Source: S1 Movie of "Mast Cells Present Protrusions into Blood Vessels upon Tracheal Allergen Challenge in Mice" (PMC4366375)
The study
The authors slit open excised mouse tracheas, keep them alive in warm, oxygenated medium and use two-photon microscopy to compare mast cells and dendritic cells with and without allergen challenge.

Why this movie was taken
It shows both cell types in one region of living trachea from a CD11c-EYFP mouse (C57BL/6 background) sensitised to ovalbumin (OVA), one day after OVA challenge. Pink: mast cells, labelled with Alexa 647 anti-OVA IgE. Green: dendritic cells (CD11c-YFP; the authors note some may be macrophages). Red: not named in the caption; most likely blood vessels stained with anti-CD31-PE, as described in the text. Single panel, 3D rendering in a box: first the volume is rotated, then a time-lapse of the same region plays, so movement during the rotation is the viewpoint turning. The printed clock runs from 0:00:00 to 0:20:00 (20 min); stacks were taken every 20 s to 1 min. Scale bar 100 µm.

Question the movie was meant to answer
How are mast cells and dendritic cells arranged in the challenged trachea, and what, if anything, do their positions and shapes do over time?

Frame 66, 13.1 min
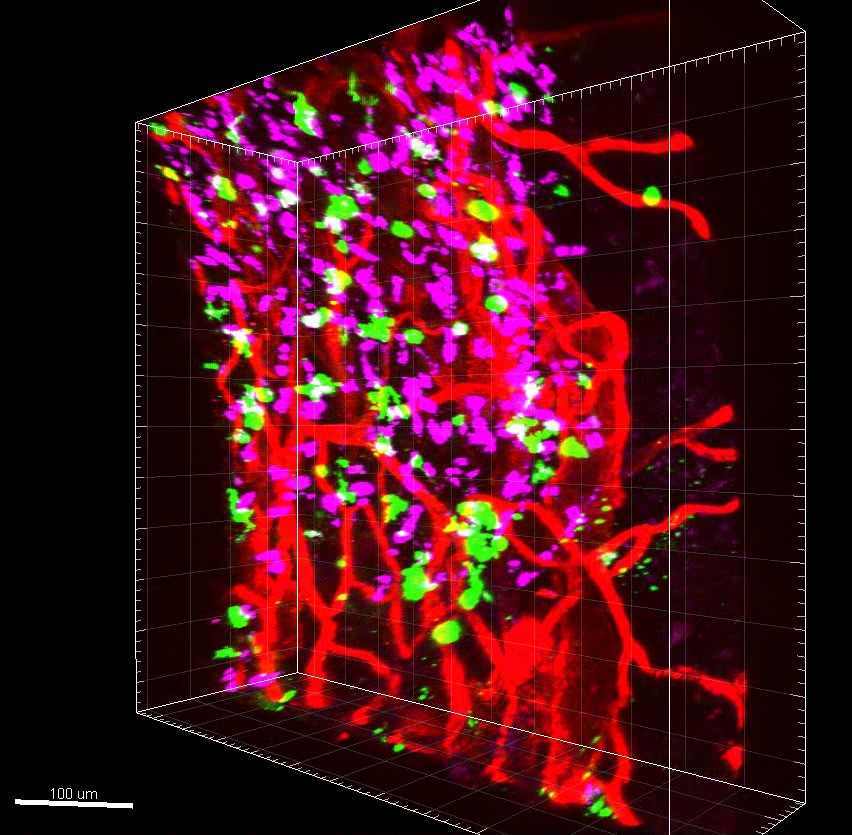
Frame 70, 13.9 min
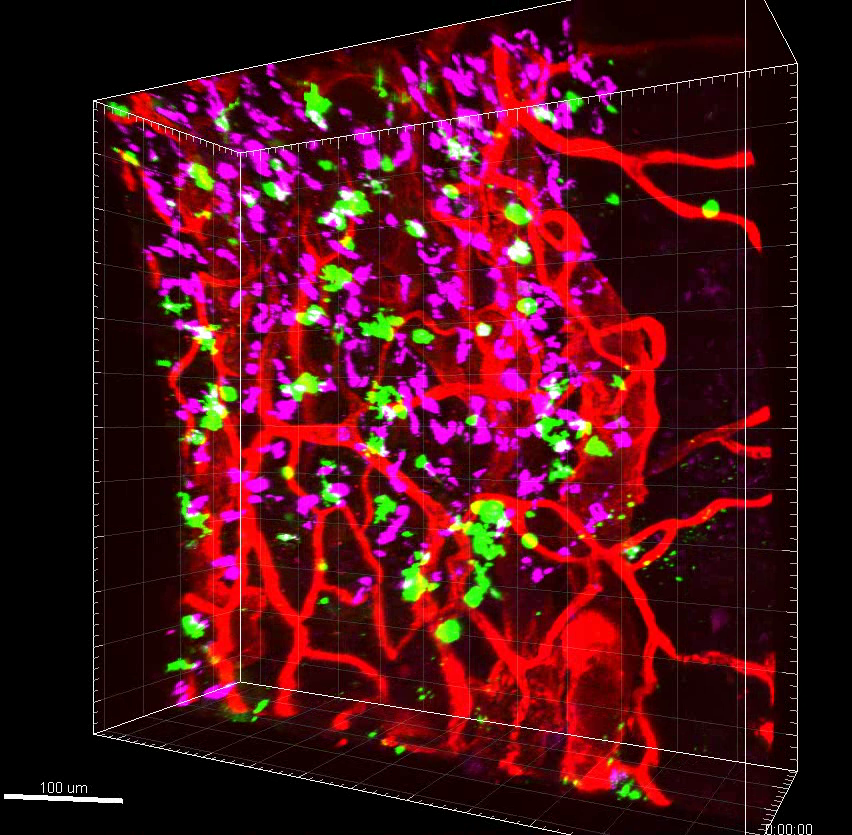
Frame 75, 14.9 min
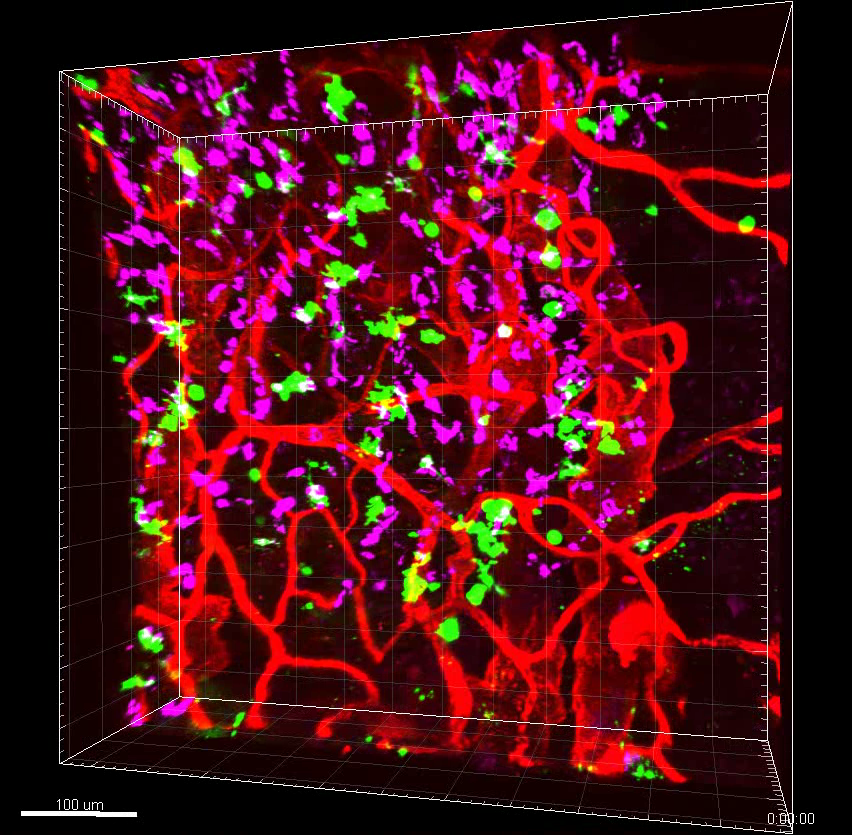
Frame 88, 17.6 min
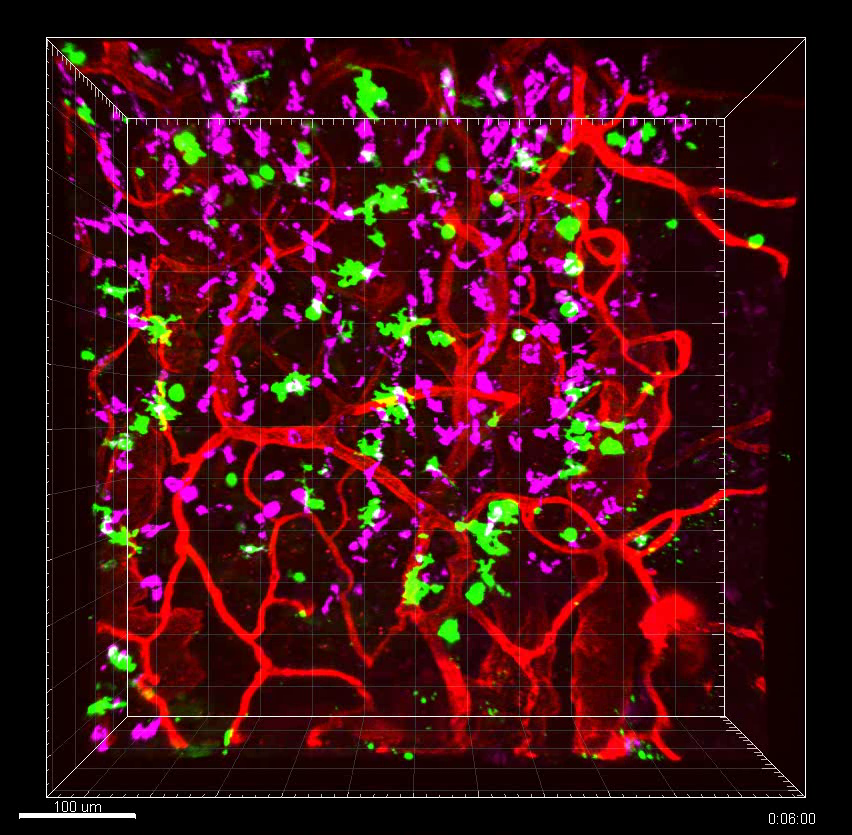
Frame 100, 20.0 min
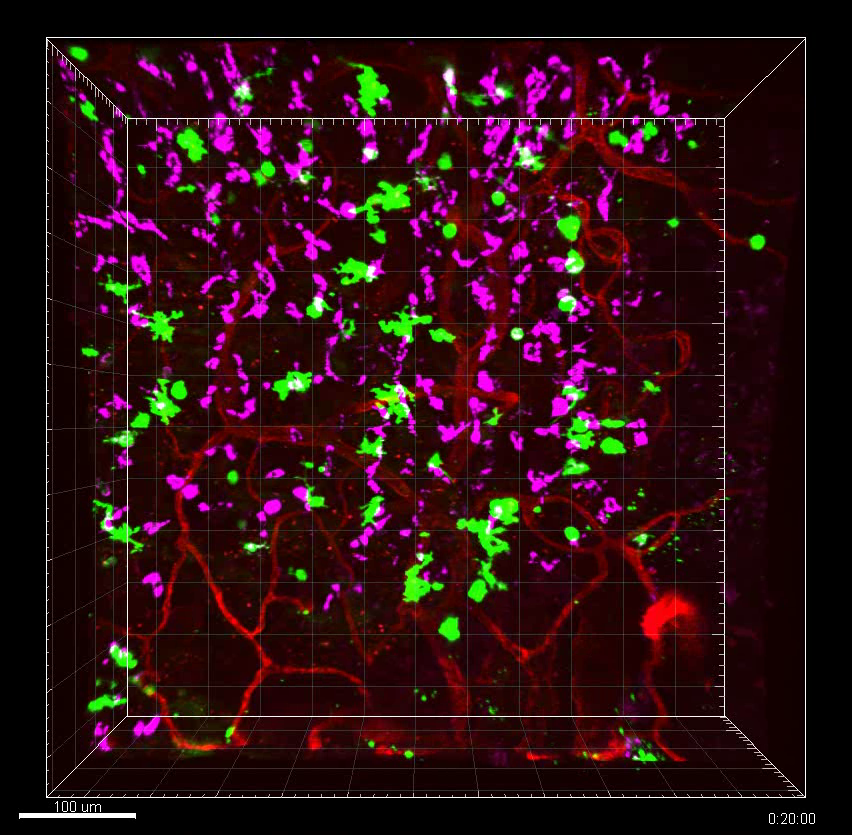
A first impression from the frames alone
One round YFP cell crawls, stalls and trails a process while its neighbours stay fixed. Seen, with distances from the notes: the cell withdraws a thin process, moves about 7 µm in one direction until about clock 0:13, then stalls with a process behind it again. The adjacent round YFP cell and nearby mast cells hold still. Inference: the stop-and-go pattern suggests adhesion and release of a rear process, so an average speed would hide this cell's behaviour and a short movie would class intermittent movers as sessile. Local tissue relaxation is less likely because immediate neighbours do not follow.

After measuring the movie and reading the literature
One round tracheal immune cell creeps, then slows
In an allergen-challenged mouse trachea kept alive in a dish, one of 35 compact dendritic cells or macrophages creeps about 7-8 micrometres in 12-13 minutes and then nearly stops; a thin process on its rear side shrinks and reappears, but not in step with the stopping.

What cannot be settled comes first: without raw stacks, longer recording or inhibitors, the proposed mechanism, repeated adhesion and release of the rear, is untested, and what the movie shows does not favour it.

The challenged trachea in this movie is crowded with CD11c-YFP cells that hardly move. One does. The lowest round cell beside the looped vessel slides 7-8 µm during the 19 minutes followed, after local drift is removed. It is one cell of 35, in one sample. At four segmentation thresholds it always ranks first in net displacement and in straightness. The two round cells above it end within about 1 µm of where they began, although a small round cell lower left drifts 3.7 µm. The first reader's description therefore holds, with that exception.

Artefacts explain little. Green barely fades while red does, area is constant, and most of the motion is not along the line on which a depth change would move it in this view (inference). Tissue relaxation should have carried the cells above it along. Active movement of this cell is the best account, though inferred.

'Stop-and-go' needs a go after the stop. Speed falls from about 0.7 to 0.5 to under 0.1 µm/min; a break near 12.5 min fits, but smooth slowing fits as well or better. Nor does the process behave as a tether: it is longest at 1 min while the cell already moves, vanishes, returns at 7-8 min in mid-travel, and again at 19-20 min. Sliding along a mast cell is unsupported, since the overlap shifts as the volume turns.

The reader also argued that average speed would hide this cell. That is only partly so, and for another reason. By path length it ranks 3rd to 8th, among 9-13 objects above 8 µm, most of which go nowhere. Path-based speed mixes it with jitter but does not make it average. Those paths come from a rendered movie, not the authors' tracks.

The paper reports speeds below 1 µm/min and active processes, not this cell. In the one other usable movie, a round cell moves only with its tissue. Motile CD11c-YFP DCs beside non-displacing macrophages are known in lung, and crawling DCs with trailing uropod-like structures in skin. Round immobile cells have been treated as dead in a similar preparation, so still neighbours cannot be read as paused movers. This is one slow migrating cell: real and ordinary, a modest argument for reporting displacement beside speed.

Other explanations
(1) Stop-and-go by adhesion and release of the rear: about 10%. For: the longest process is at the start and a process is back at 19-20 min. Against: one slowing, no restart; smooth deceleration fits as well; the cell moves about 1 µm/min at 1-2 min when the process is longest, and the process reappears at 7-8 min mid-travel.
(2) Local tissue relaxation: about 5%. For: slowing after mounting would look like this, and one cell about 45 µm away also drifts, in a different direction. Against: the two round cells above stay within 0.4-1.1 µm.
(3) Depth or perspective change: about 5%. Against: mostly non-radial motion, constant area. z not measured.
(4) Bleaching or thresholding: about 1%. Green area falls only about 6% while red fades; result holds at four thresholds.
(5) Guidance along a mast cell: under 10%. IgE signal overlaps 35-49% of the cell's image, but the overlap and the mast-cell lobe slide against the cell as the volume turns, so at least part is superposition in depth.
(6) Immobile round neighbours are dead or dying, so their stillness says nothing about paused movers: open, about 30%; PMC3458805 uses 'dead (round, immobile) cells' as drift reference.

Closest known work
NEAREST: PMC9560158 (opened at passages): lung slices; CD11c-YFP DCs displace whole bodies while CX3CR1-GFP bronchus-associated macrophages, also CD11c+, probe without net movement. Same: motile beside sessile airway antigen-presenting cells. Differs: naive lung, two reporters, many cells. Left as new here: only that one such slow displacement is visible in challenged trachea explant.
PMC4366375 (source, opened): same movie; slow mean speed and active processes, no individual mover.
PMC3458805 (opened): airway DC velocity in CD11c-EYFP lung slices with OVA models; keeps only tracks displaced over 2.5 µm; round immobile cells as drift reference.
PMC2583051 (opened at passages): dermal CD11c-YFP DCs crawl at 3.7 µm/min with trailing uropod-like structure, sessile epidermal cells, arrest after LPS. Differs: skin, faster.
PMC5429620 (opened at passages): in vivo tracheal DC probing extensions; body movement of this kind not found in those passages.
PMC4491822 (abstract only): immature DCs slow when myosin IIA moves to the front.
PMC10110959 (abstract only): BMDCs switch between slow-diffusive, slow-persistent and fast-persistent modes.

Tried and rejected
Whole-frame registration: residual drift 1-2 px, subtracted; the blue-channel phase correlation jumped 2 px at frame 93 but green did not (cause not established), so object medians were used. A 12 px blue 'displacement' was a merged 3343-px object and was discarded. Mast-cell guidance weakened by parallax. A process-speed linkage was sought and failed: long while moving (1 min), absent in motion (6 min), present in motion (7-8 min), present near rest (19-20 min). The claim that mean speed fully hides the cell was tested and narrowed: path rank 3-8 of 35-36, not average. S3 round cell tested for movement: moves with the tissue. Searches for round motile CD11c-YFP cells in allergic trachea and for DC-mast cell crawling found no match.

